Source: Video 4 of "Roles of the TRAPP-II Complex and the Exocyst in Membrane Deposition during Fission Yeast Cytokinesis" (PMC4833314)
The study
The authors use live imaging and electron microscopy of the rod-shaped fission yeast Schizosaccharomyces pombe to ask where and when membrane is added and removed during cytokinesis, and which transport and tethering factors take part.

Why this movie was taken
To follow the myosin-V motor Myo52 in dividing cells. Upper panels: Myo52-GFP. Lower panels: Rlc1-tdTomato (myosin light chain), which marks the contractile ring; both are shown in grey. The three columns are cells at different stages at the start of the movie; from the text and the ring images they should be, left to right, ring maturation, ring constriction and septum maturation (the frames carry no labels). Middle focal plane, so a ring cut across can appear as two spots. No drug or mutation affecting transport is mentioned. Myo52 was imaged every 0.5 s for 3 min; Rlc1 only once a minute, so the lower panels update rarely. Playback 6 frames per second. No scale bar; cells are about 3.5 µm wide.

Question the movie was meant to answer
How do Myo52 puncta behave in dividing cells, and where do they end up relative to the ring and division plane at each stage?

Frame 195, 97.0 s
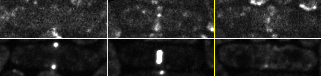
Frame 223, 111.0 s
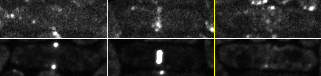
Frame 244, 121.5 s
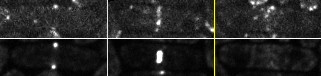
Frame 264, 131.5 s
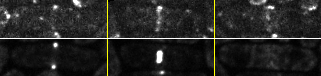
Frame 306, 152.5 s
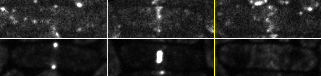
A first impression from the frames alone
One motor cluster runs in, pauses, backs off, re-approaches more slowly and then stays docked for about 20 to 25 s. Frames and notes: the punctum runs about 2.2 µm at roughly 1.5 µm/s (108.5 to 110 s), pauses about 0.7 µm short, backs off to about 1.4 µm by 115.5 s, then moves in at about 0.5 µm/s. A brighter punctum occupies the edge from 118 s and is faint by 144 s. A fast phase, a reversal and a slower final phase suggest two modes of movement. Inference: cable transport may hand over to capture by ring-linked actin or by a cable being reeled in. The brightening on arrival could mean merger with motor already there. Cable swing and a dim link between frames remain alternatives.

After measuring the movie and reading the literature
Motor cluster stalls, backs off, then joins ring-edge cluster
In one dividing fission yeast cell, a spot of the transport motor Myo52 appears to run toward the division ring, stall just short of it, drift back, then move in and merge with motor already gathering there; the back-off was seen in 1 of 6 arrivals followed at this edge, and its speeds lie within the spread of the others, so it is most simply irregular delivery seen once.

Myosin-V carries secretory cargo along actin cables to the fission yeast division site. The first reader saw one Myo52 cluster run in, pause, back off, return more slowly and dock, and asked whether two kinds of movement were at work. The mechanism cannot be tested here: there is no actin channel, no depth, and no other Myo52 movie.

What is seen is one event. The spot runs in at 1.36 µm/s, stalls about 0.7 µm short, moves back to about 1.3-1.4 µm by frame 231, and merges at the edge by frame 237. The approach corridor holds one spot in 24 of 25 frames and is mostly empty otherwise. But the missing frame, 226, falls at the turn-round, when the spot is faint, so two different clusters remain possible (about 12%).

Two parts of the account do not hold. The final approach averages 0.48 µm/s, but its steps (0.63, 0.06, 0.44, 1.20) are a stall and a jump. The bright docked spot is not this cluster alone: the edge was brightening in frames 233-235, and it gained about 1000 units on merging, near the mover's 1300. The summed signal agrees with merger but is noisy. The 27 s of edge occupancy includes a second rise near frame 252 as another spot approached, so it is not one cluster's dwell.

Counts limit any wider claim. Of 6 hand-linked arrivals at this edge, 1 backs off, 2 stall and 4 are not seen to stop. The 5 others average 0.66-1.50 µm/s. The final phase here is slower than all five, though a near-miss was slower still (0.32). That leaves a spread with few events, not evidence for two classes, and not proof that stop-and-go is the rule. The other movies carry different labels and were not tracked; by eye, Ypt3 and Trs120 spots also run, stall and drift.

The fast phase agrees with about 1.2 µm/s for Myo52-carried exocyst dots. In budding yeast, long apparent tethering has been put down to slow imaging and hot-spots, and plant vesicles move erratically before docking. The source paper reports delivery and brief stillness, but records only final positions. Figs 1, 2, 3 and 5 show no reversal; S3 Fig, which shows this movie, was not supplied.

The simplest reading, inferred, is irregular motor-driven transport ending in merger with motor already there (about 70%). What is left as new is one back-off before docking.

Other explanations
1. Two different puncta before and after frames 225-227: about 12%. For: the only empty corridor frame is 226, at the turn-round; the spot is faint and the fit jumps to the edge. Against: one spot before and one after, none left behind.
2. Cable swing or motion in depth projected as back-off: about 10%. For: single plane, dimming at frames 224-227. Against: the back-off lies along the cell axis (x 59.7 to 64.0, y about 8-9) and the spot is sharp again by frame 229.
3. Hand-over to ring-linked capture or a reeled-in cable (first reader): about 7%. For: a stall then a pull-in, with a mean below the 5 other arrivals. Against: the steps are uneven (0.06-1.20 µm/s) and the near-miss shows slow motion without docking. Untested, no actin channel.
4. Codec, drift or splicing: under 1%. Compression ringing is visible near frames 219-225, but the spot is 4-13 SD above background.

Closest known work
Nearest opened: PMC4833314 (source): same movie, delivery and brief stillness at the division plane. Left as new: only the single back-off before docking.
PMC3386988 (opened, passages): exocyst dots carried by Myo52 at about 1.2 µm/s to cell tips; same motor and speed, different site; no reversals in the passages read.
PMC9671497 (opened, passages): budding yeast vesicles tether about 5 s before fusion; the authors think earlier 15-18 s estimates were artefacts of slow imaging and hot-spots. Supports reading the long 'dock' as shared occupancy; different organism.
PMC8745698 (opened, passages): plant vesicles move erratically for seconds, then pause, with myosin XI present early in the pause. Similar behaviour before docking; different system.
PMC2605553 (opened, passages): actin cables flow away from For3 sites at cell tips, carrying For3 dots; a possible basis for slow backward drift, untested here.
PMC12574955 and PMC12578440 (opened, passages): later division-site work; no Myo52 reversal or dwell in the passages read.
PMC4542287 (opened, passages): Myo52 localisation in tropomyosin mutants.
The eight searches gave no paper on Myo52 back-off at the ring. Older Myo52 tracking papers were not reached.

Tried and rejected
Steady slow final mode: rejected, the steps are 0.63, 0.06, 0.44, 1.20 µm/s. Single-cluster dwell of 20-25 s: not supported, the edge brightened before arrival and again near frame 252. Different puncta: tested by corridor count, disfavoured but not excluded (frame 226 empty). Merger: fits and summed signal agree only within noisy frame-to-frame variation. Movie artefact: no near-duplicate frames. Not run, and no calls left: tracking or counting in S1, S2, S7 and S8; opening S9; automated linking of all arrivals.

